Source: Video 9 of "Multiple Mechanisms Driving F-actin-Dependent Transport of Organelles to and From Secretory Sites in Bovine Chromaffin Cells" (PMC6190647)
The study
The authors culture chromaffin cells from bovine adrenal glands, stimulate secretion by depolarising them with high potassium (59 mM KCl), and use live confocal microscopy to follow the F-actin cytoskeleton together with organelles.

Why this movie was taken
It follows F-actin aggregates and nearby vesicles in one representative stimulated cell at 30°C. Green is EGFP-LifeAct, which labels F-actin; red is RFP-NPY, which labels dense-core chromaffin granules (secretory vesicles). The two colours were acquired sequentially. The view is the top polar plane of the cell, not the equator. The file opens with a title card; "S" in a frame marks stimulus time. Recordings in the study generally last 60 s, with stimulation from 10 to 50 s, but this movie's frame interval and playback speed are not stated, and no clock or scale bar is seen in the frames supplied. Cells are about 20 µm across.

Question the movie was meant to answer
Do F-actin aggregates and nearby vesicles move during stimulation and, if so, along what paths and in what relation to each other?

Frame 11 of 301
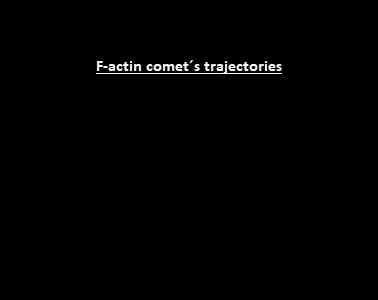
Bovine chromaffin cells are the neuroendocrine cells of the adrenal medulla. They store catecholamines and peptides, including NPY, in dense-core granules and release them by exocytosis. Work on these cells has shown that a cortical F-actin mesh lies beneath the plasma membrane, where it restrains many granules but also gives them tracks and, with myosin, force. High potassium depolarises the cell, opens voltage-gated calcium channels and lets calcium in. Calcium triggers fusion of primed granules and also remodels the cortex, through severing proteins such as scinderin and through new polymerisation, so actin can act as both barrier and transport machinery.

The experiment pairs LifeAct, which reports F-actin, with NPY, which reports granules, at the cell's top pole, where the cortex is seen face-on and lateral movement can be followed. It asks whether actin aggregates travel during stimulation, and whether granules move with them, ahead of them or independently. Granules propelled by polymerising actin tails, granules hauled by myosin and cortex flowing as a whole would probably give different paths.

No cell is visible yet, only a title card naming "F-actin comet's trajectories", so the resting state cannot be judged. "Comet" is the authors' term; a propulsive tail remains to be shown.

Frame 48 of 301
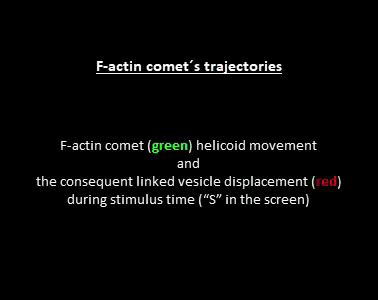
The chromaffin cell is still not shown, so nothing can yet be said about its cortex or granules, at rest or stimulated. The card now gives the authors' reading: F-actin comets move along helicoid paths during the stimulus, and linked vesicles are displaced as a consequence.

That is a causal claim to test. If actin drives the granules, LifeAct aggregates should start moving first or together with neighbouring NPY granules, keep a steady spacing and turn when they turn. Curved paths could come from asymmetric filament growth or from myosin-driven torque in the cortex, but also from the whole cortex swirling or the cell shifting, which would carry unlinked structures along too. A single polar plane can show curving or circling but not the depth component of a helix, and sequential acquisition of the two markers can create a small false lag between them.

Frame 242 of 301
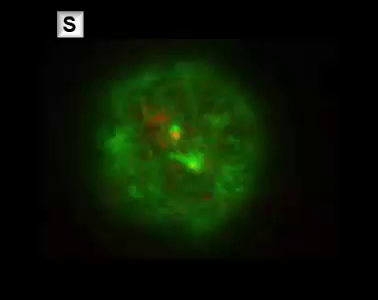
The chromaffin cell is now under high-potassium stimulation, and its polar cortex is uneven: LifeAct shows a patchy F-actin mesh with two dense aggregates near the centre. Calcium entry is probably remodelling this mesh, with severing loosening some areas while new polymerisation builds others, but no resting view of the cell is available to show whether the stimulus created these aggregates.

Both aggregates carry a granule. The smaller one has a bright NPY spot against one side, partly overlapping it, as expected if a granule, or a tight group of them, is attached to actin. The larger one tapers from a broad, dense end into a thin tail, hence "comet", and its dense end holds a compact NPY spot about half as bright as the first. That places cargo at the head and actin trailing away, the layout a propulsive tail would have. Other NPY signal lies nearby without such dense actin, so association is selective.

A granule pushed by an actin tail, hauled by myosin or simply caught in a patch could look like this. Movement between the markers' sequential exposures could also alter their apparent overlap. Neither path nor linkage can be judged yet.

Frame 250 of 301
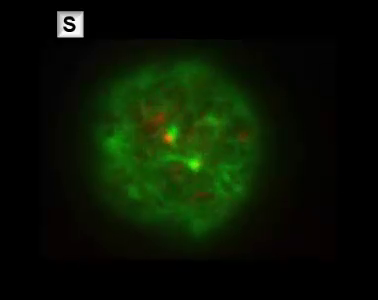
The stimulated cell is now moving two granules, each with actin behind it. The NPY spot beside the smaller aggregate advances steadily by just under 1 µm, judging from typical cell size, and veers sideways; its LifeAct partner follows over a shorter distance. The pair therefore pivots and overlaps slightly less, with the granule leading, as expected if polymerising filaments push it. Myosin pulling could give the same order, and sequential acquisition could alter the apparent spacing. Actin has not visibly started first.

In the larger comet, the fainter NPY spot slides about 0.4 µm away from the tail, toward the front of a LifeAct head that barely moves, and begins to dim. Granule in front and tail behind is the order a propulsive comet predicts, though so short a slide could also be a granule shifting within an actin patch. Meanwhile the broad actin around the head condenses into a compact knot and the tail fades by about a quarter. Contraction, severing or filament turnover could do this.

Peripheral F-actin patches stay in place, which weakens whole-cell drift or a swirling cortex as explanations. The first granule's path bends, but is too short to call helicoid.

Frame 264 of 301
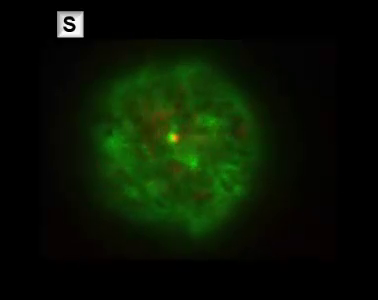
The larger comet loses its granule. Its NPY spot fades to background within about three frames, while the LifeAct head keeps nearly full brightness for several more and only then dims by about a quarter and loosens into a wedge. Release is one reading, since labelled NPY disappears suddenly at potassium-evoked fusion in other secretory cells (PMC4474633). The granule may instead sink out of the plane, but the steady actin head argues against the whole comet losing focus. Actin then disperses once its cargo signal has gone.

The first granule-actin pair turns again, and this time actin moves first. LifeAct signal shifts about 0.5 µm onto the nearly stationary NPY granule, leaving only a faint trail at its old site. After they overlap, the granule moves about 0.8 µm sideways and most of the actin lags behind it, so the granule leads again.

This order fits actin regrowing or being rearranged on a new face of the granule and then pushing it. Myosin pulling, or an attached pair tumbling through depth, would look similar, and sequential acquisition blurs their exact order. The turn adds curvature, as a looping path would, but shows no full helix. Peripheral actin remains in place, so the pair's motion is local.

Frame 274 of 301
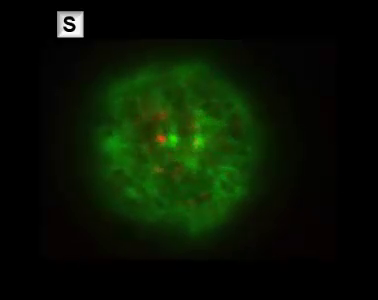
The first NPY granule now swings about half a turn around its actin partner. It passes clockwise from one side, beneath the LifeAct knot, to the opposite side, fastest midway. The knot barely moves, so actin is not visibly towing the granule here. Their spacing widens to about 1.4 µm and then narrows to about 1.2 µm, so the granule does not orbit at a fixed radius, and no actin link is visible between them. This weakens my earlier picture of a tail pushing directly on the granule; motor-driven movement around actin, or a pair rotating through depth, fits as well.

A second actin knot with an NPY spot emerges nearby, through new assembly or entry into the plane. Its granule crosses to the knot's lower side, then moves back toward overlap. Because other NPY patches and peripheral actin stay put, neither a marker offset nor whole-cortex swirling easily explains these local movements.

The larger comet meanwhile fades and spreads, consistent with disassembly or loss of focus. The half-turn supports a curved path, but not yet a helix.

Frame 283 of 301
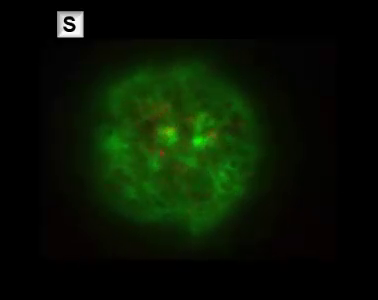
The stimulated cell now has three granule-actin pairs moving, each on its own path. The first NPY granule closes on its LifeAct knot and continues clockwise over the top, fastest early on, so that with the earlier half-turn it has covered about two-thirds of a circuit. LifeAct fills in on the side the granule has just left, and the compact knot broadens into a patch. New polymerisation behind the moving granule could do this. NPY then loses nearly half its brightness in a single frame and stays dim over the patch. Partial release, loss of one of several clustered granules, or a step out of focus could explain that drop.

The second granule emerges from its brightening, compact knot and moves about 1.5 µm outward, curving slightly the opposite way. The different directions argue against a swirling cortex and suggest local forces.

A third granule advances about 1.6 µm toward the first pair. LifeAct becomes distinct just behind it as it moves, then is left behind. This fits an actin tail pushing a granule, although myosin pulling remains possible. The paths loop, but depth, and thus a helix, is unproven.

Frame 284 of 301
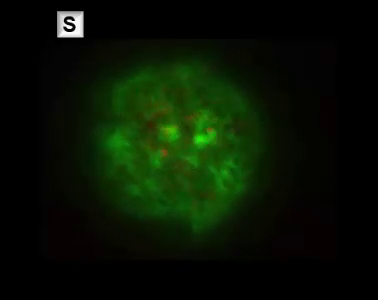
The stimulated cell now shows F-actin joining the second granule to its knot. LifeAct signal between them strengthens into a curved arm about 1-2 µm long, and the NPY spot, now more compact, sits at its tip. The granule shifts by roughly half a micrometre relative to the cell, bending around the arm's end, while the dense knot stays at the arm's base. Local polymerisation along the granule's recent path could leave such a curved tail and push from behind. The granule could equally be pulled along a pre-existing bundle that has only now come into the plane. One step cannot separate these, and the sequential exposures limit how precisely the contact can be placed.

The whole cell, peripheral actin included, also jumps together by about 0.3 µm in this single step, roughly ten times its usual frame-to-frame shift. Movement of the cell or stage, rather than transport, therefore accounts for most of the third granule's displacement. The second granule moves differently, so its turn is local. Because such a jump could include a small change in depth, the arm's sudden clarity is only moderate evidence of growth. NPY over the first pair's patch remains dim.

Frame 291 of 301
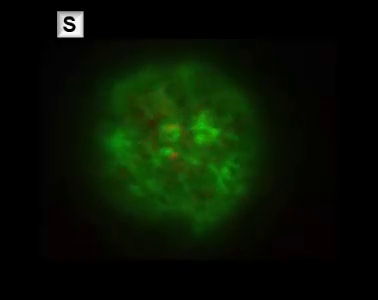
The stimulated cell now drives the third granule with actin gathered tightly behind it, a clear comet-like arrangement. The NPY spot first creeps while LifeAct behind it extends from a diffuse patch toward it. That actin then condenses against the granule's rear, and the granule moves faster and veers clockwise, ending about 1 µm from where it began while peripheral actin stays put. Local polymerisation pushing off-centre would bend the path this way, though myosin pulling could too.

The second granule leaves its actin arm. An NPY spot, probably the same one, dims, crosses above the knot counterclockwise and fades toward the first pair. The arm stays behind and merges into a branched, looped mesh, which argues against it being a tail travelling with that granule. A short LifeAct projection appears along its route only after it passes.

The first pair's patch dims and loosens unevenly, with LifeAct strongest along its top and one side. NPY persists there as a faint band along the top, so full release now looks less likely. The paths curve, but a helix remains unproven.

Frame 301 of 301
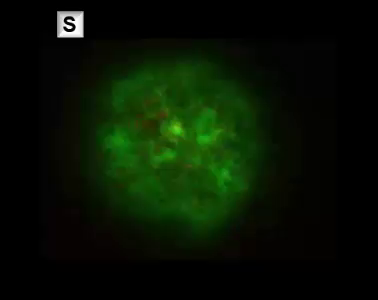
The stimulated cell now sends the third granule clockwise around its actin knot, as it did with the first granule. The NPY spot passes from the knot's lower right, beneath it, to its left, covering nearly 2 µm while the knot hardly moves. NPY then stretches and dims, through release or loss of focus, and the LifeAct knot extends toward the granule's new side only afterwards. Actin is therefore no longer simply behind this granule, so the comet-like push I favoured was at most brief; motor-driven movement around actin, or a pair rotating through depth, fits as well.

In the first pair, NPY shifts clockwise off the top of the loose actin patch, and both markers condense into one strongly overlapping spot, suggesting actin gathering around the remaining granule. The second mesh dims slightly and its branches loosen, probably by turnover, although smoothing in the last frame makes its outline uncertain.

The movie thus supports local, curving, actin-associated movement, but not a proven helix or actin as its cause. With no view before or after stimulation, its dependence on the stimulus is also untested.

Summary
Chromaffin cells store hormones in dense-core granules beneath a cortical F-actin mesh, which in other work both restrains granules and helps move them (PMC5748413). Depolarisation admits calcium, which triggers exocytosis and probably remodels this mesh. No clock is shown, so times are frame numbers, and every view of the cell is marked as stimulated.

At frame 242 the polar cortex holds two dense LifeAct aggregates, each with an NPY granule. By 250 both granules move ahead of their actin. The larger comet's NPY then fades to background by about 253, and its actin head disperses only afterwards. The first pair turns by 264, with actin and granule alternately leading, and its granule then makes about two-thirds of a clockwise circuit around its knot before dimming abruptly near 280. A second granule curves the opposite way around another knot between 278 and 290. A third advances with actin close behind until 291, then rounds its own knot by 301. At the end, the first pair's markers overlap strongly. Apart from one jump of the whole cell at 284, peripheral actin stays largely in place, so these are local movements within a stable cortex.

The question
The movie answers partly. During stimulation, F-actin aggregates and nearby granules do move, along short, curved, partly looping paths (frames 250, 264, 274 and 283). The granules often travel farther than their actin, which mostly reshapes, condenses or spreads. Their relation is close but variable: granules lead at 250, actin moves first at 264, granules swing around nearly stationary knots at 274 and 301, and actin trails one granule at 291. Opposite turns and stable peripheral actin argue against whole-cortex rotation. A single plane cannot prove a helix, sequential exposures blur the order of movement, and this cell has no resting view. In a companion movie of another cell at its equator (Movie 8), a LifeAct comet absent before the stimulus mark grows behind a granule once it appears, and the granule moves toward the cell edge ahead of it. That supports stimulus dependence and propulsion in one case, but without blocking actin, that actin displaces the granules here remains unproven.

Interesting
First, granules swing around nearly stationary actin knots, clockwise in two pairs and the opposite way in another. A motor carrying granules along curved filaments, or pairs tumbling through depth, could explain this. I am moderately sure of the in-plane paths, but unsure of the mechanism. Fast volumetric imaging with simultaneous markers, with and without myosin II or V inhibition, would test it.

Second, the larger comet's granule signal vanishes within about three frames while its actin head stays bright, then the head disperses. The granule may have fused and released its NPY, after which actin assembly ended, or it may have dropped below the plane. I am confident of the order, but not of release. A pH-sensitive granule cargo with LifeAct, and Arp2/3 inhibition, would separate these.

Third, the first granule loses nearly half its NPY brightness in one frame while LifeAct spreads around it, and actin later gathers over the NPY that remains. This could be partial release, loss of one granule from a cluster, or a change of focus; my confidence is low. The same cargo sensor with a membrane dye would show whether fusion precedes the actin spreading.

